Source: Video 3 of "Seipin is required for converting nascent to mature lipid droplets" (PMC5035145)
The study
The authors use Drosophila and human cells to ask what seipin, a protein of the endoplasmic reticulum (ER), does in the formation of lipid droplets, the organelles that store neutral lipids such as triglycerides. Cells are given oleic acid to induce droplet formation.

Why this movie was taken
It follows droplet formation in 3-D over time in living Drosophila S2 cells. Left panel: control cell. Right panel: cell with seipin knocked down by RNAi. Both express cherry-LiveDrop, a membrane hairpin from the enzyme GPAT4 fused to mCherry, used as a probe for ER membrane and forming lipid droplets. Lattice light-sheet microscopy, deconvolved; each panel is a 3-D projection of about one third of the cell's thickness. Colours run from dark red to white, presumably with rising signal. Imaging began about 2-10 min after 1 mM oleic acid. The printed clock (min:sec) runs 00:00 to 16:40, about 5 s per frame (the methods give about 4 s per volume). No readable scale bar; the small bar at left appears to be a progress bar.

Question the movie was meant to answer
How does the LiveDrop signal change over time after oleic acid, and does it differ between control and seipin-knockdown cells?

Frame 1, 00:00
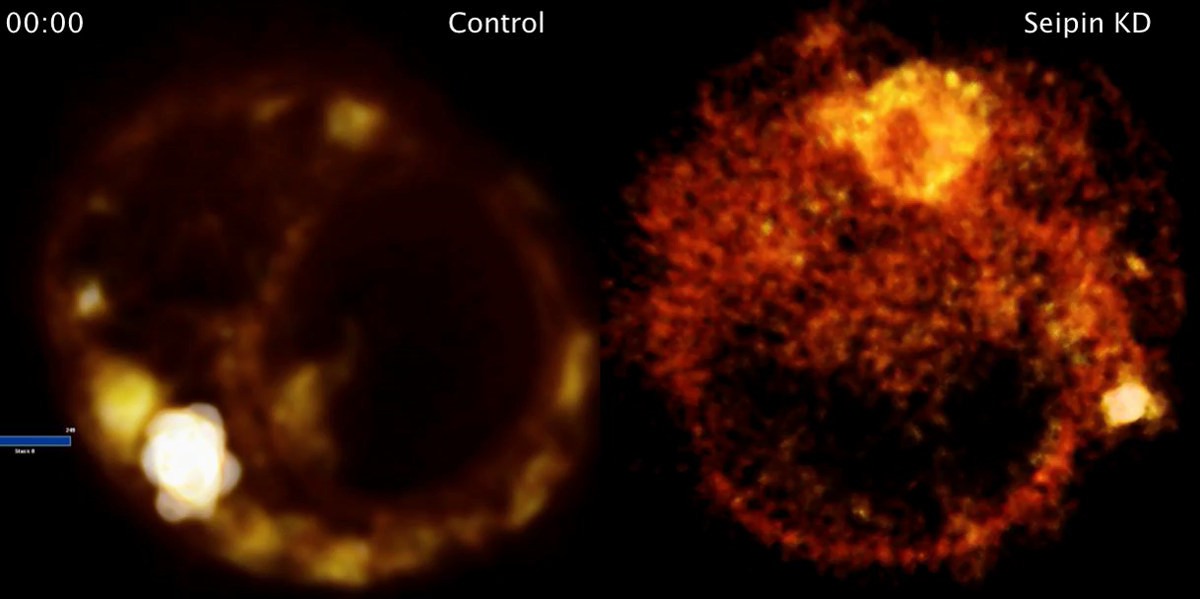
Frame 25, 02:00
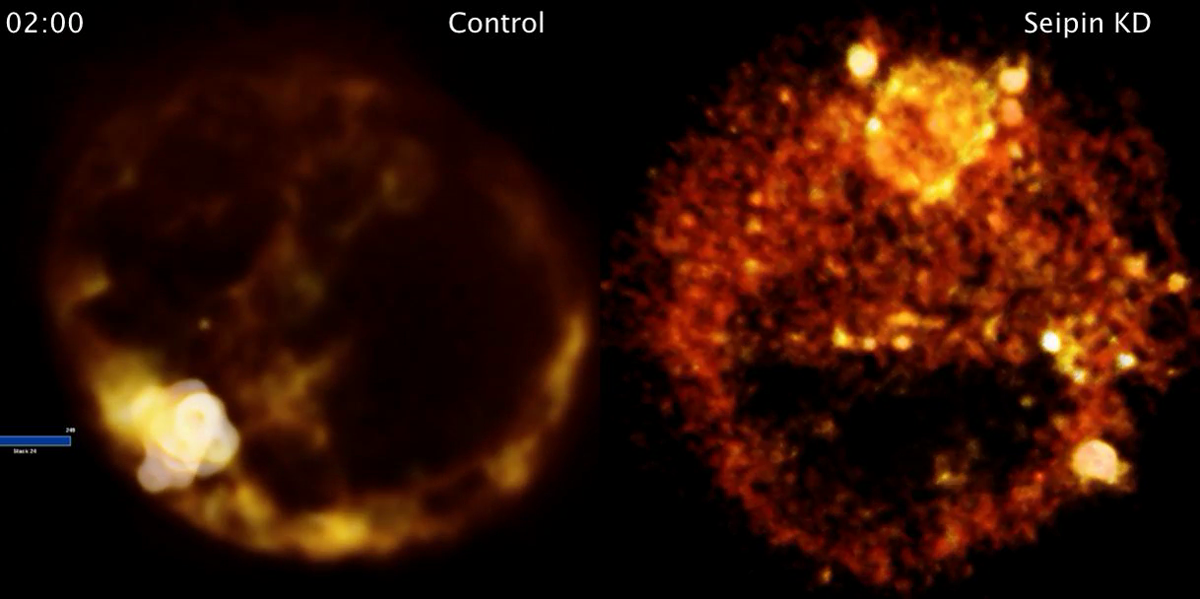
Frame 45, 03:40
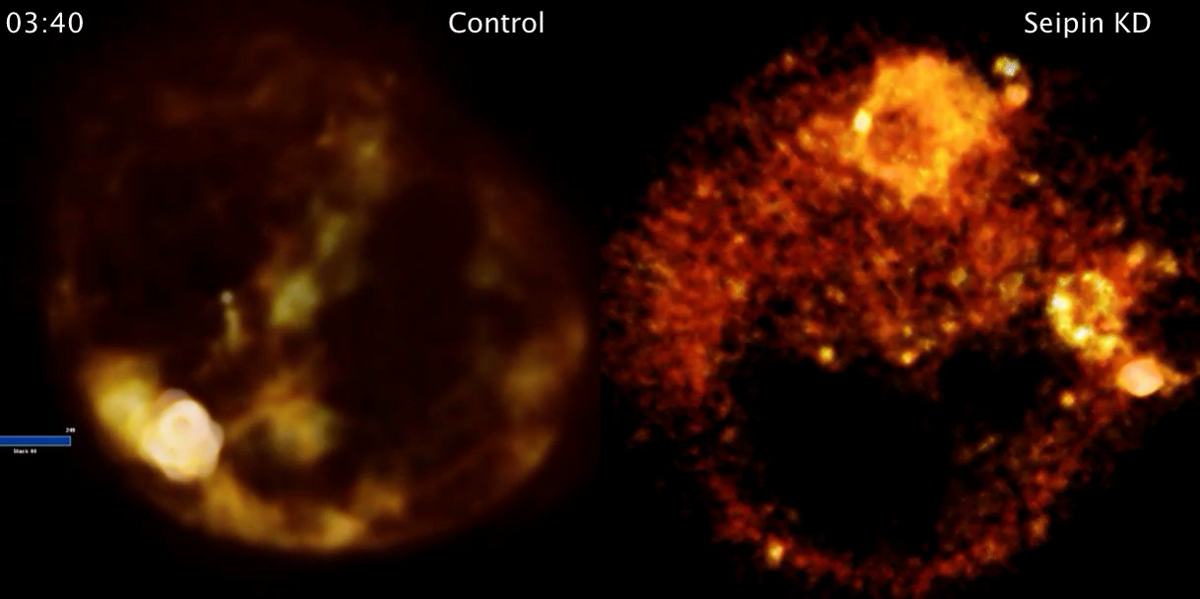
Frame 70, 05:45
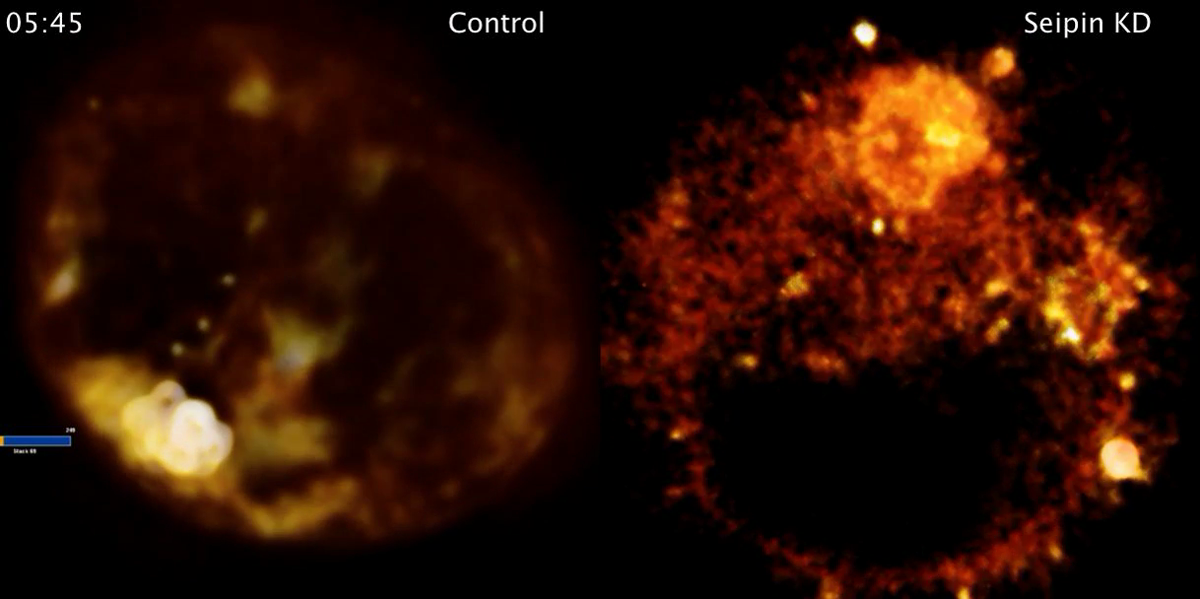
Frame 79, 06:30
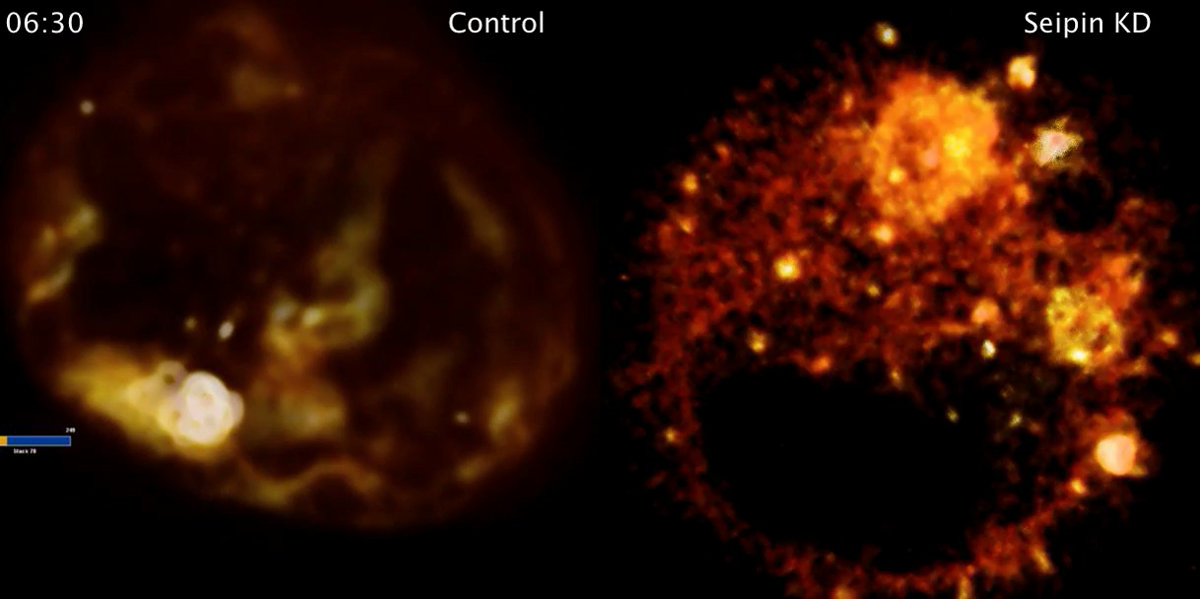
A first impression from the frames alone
The large LiveDrop-rich structure disperses while the nearby patch condenses. In the frames, the large structure starts as the brightest broad membrane mass, with a dim centre. It fills in by about frames 92-98, has a sharp border at frame 105 and blends into surrounding ER after about frame 143. Over the same time the patch goes from faint mottling to a beaded ring (frames 12-75), then to a dense filled mass that is more compact than the large structure at the end. Both are non-punctate LiveDrop stores, so they may exchange membrane or probe, or be two stages of one ER assembly such as stacked or whorled membrane packing and unpacking. That link is inference. The notes describe each change but do not test whether they are coupled. Opposite movement of the two objects through the slab is the main alternative.

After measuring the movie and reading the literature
Two membrane masses change in one cell
In one seipin-depleted fly cell (1 of 1 filmed this way), a large bright membrane mass blurs and fades while a smaller one fills in, but the changes are mostly one after the other and are more likely due to the cell moving through the displayed one-third-thick slice than to membrane passing from one mass to the other.

This concerns one cell, one large LiveDrop-rich mass and one patch. The test that would decide the cause, whole-cell signal in each mass with the ER channel alongside, cannot be run from the movie, so the cause is inferred.

What is seen: the large mass starts with a dim centre, fills by roughly frames 61-97, and loses its border after about frame 140. The patch starts mottled, becomes ring-like and ends dense. With a generous region the large mass stays near 4.4-4.8 units until frame 140 and then falls to 2.95, while the patch rises from 1.02 to 1.77 by frames 121-140 and levels off. A tighter region makes the large mass fall earlier, so some overlap remains. The patch's displayed area grows, so 'condenses' is the wrong word.

Transfer between them is not supported. Integrated signals show no overall relation and vary together within each third of the movie.

A more likely account is that the cell moves through the slab, which holds only a third of its thickness. Two of two droplets examined frame by frame are sliced and restored within seconds to about a minute. Their clipped frames are yellow-green: median excess 13.2 in 15 clipped frames against 5.2 in 9 whole ones, with overlap. The patch exceeds 8 on that cue in 96% of frames 1-100 but 2.5% of frames 121-201. The large mass shifts steadily the other way. Patch brightness also doubles in 35 s.

Several results count against this. ER over the nucleus leaves the view by frame 40, before either main change. Patch tint and brightness show the predicted opposite relation only in frames 61-120, not in the other two periods or after detrending. Some tint change around frame 151 is shared by the rest of the cell. The cue rests on two droplets. I therefore put movement through the slab at about 68% for both changes together, higher for the patch than for the large mass, and leave about 22% for real rearrangement of stacked ER in one or both.

Broad bright patches also appear in a control cell, and a knockdown cell with an ER marker has bright blobs, so these bodies may simply reflect probe expression. The nearest paper opened describes mobile, reversible ER bodies in plants. The source paper uses this movie for droplet puncta and does not mention the masses. What could remain new is a late loosening of one mass in one cell, at about 10%. Interest is low.

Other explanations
A. Transfer of membrane or probe between the masses (about 4%). For: opposite long trends (local-contrast rho -0.67), which any two opposite trends would give, and overlap at frames 81-140 with the tight ROI. Against: thresholded integrated signals rho about 0.00 (circular-shift p=1.0), positively related within frames 1-70 (0.28), 70-140 (0.77) and 140-201 (0.60); frame-to-frame differences correlate -0.07 to +0.34 in four ROI/channel settings and 0.52 thresholded. No clear negative coupling; shared fluctuation fits motion or rendering. A slow transfer hidden by motion is not excluded.
B. One or two real, separate rearrangements of stacked, expression-induced ER (OSER-like) (about 22%). For: the large structure's border is lost smoothly over minutes, late, after the measured depth change ended, while the surrounding ER brightens; OSER bodies elsewhere behave this way. Against: neither body is identified; tint trends also shift then.
C. Bleaching as main cause (about 2%). Displayed cell total falls 28.9 to 24.1, which can add to the late fading, but the patch does not fade.
D. Probe draining into new droplets (about 2%). Droplets form, but no source-sink balance can be made from one slab.
Remainder: unlisted.

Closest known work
Nearest opened: PMC8430881 (passages). OSER bodies induced by an HMGR membrane domain in plants are connected to ER, change shape, have blurry fluctuating borders, form reversibly and are proposed to compact inward. Same: large ER bodies with an expressed membrane probe that change shape. Differs: plants, EM-identified, no paired exchange. PMC5035145 (opened): same movie, reports puncta only. PMC2737311, PMC8026990 and PMC10735356: seen only as search openings, not opened. Left as new: at most that one LiveDrop mass in one seipin-depleted fly cell may loosen within minutes; a paired exchange was not found in print and is not supported here.

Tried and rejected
Automatic patch tracking jumped to the neighbouring droplet; replaced by hand keyframes. Automatic nucleus area leaked out of the cell; not used. Border tilt too noisy to use as proof. Whole-trend rho of -0.67 rejected as evidence of coupling. Two ROI sizes, green channel alone and centres shifted 8-10 px tried: the patch rise and large-structure fall hold, but their overlap depends on ROI size. Frame duplication: no near-zero frame differences. Prediction that patch tint and brightness are negatively related frame by frame: failed overall. First script failed on a missing module.

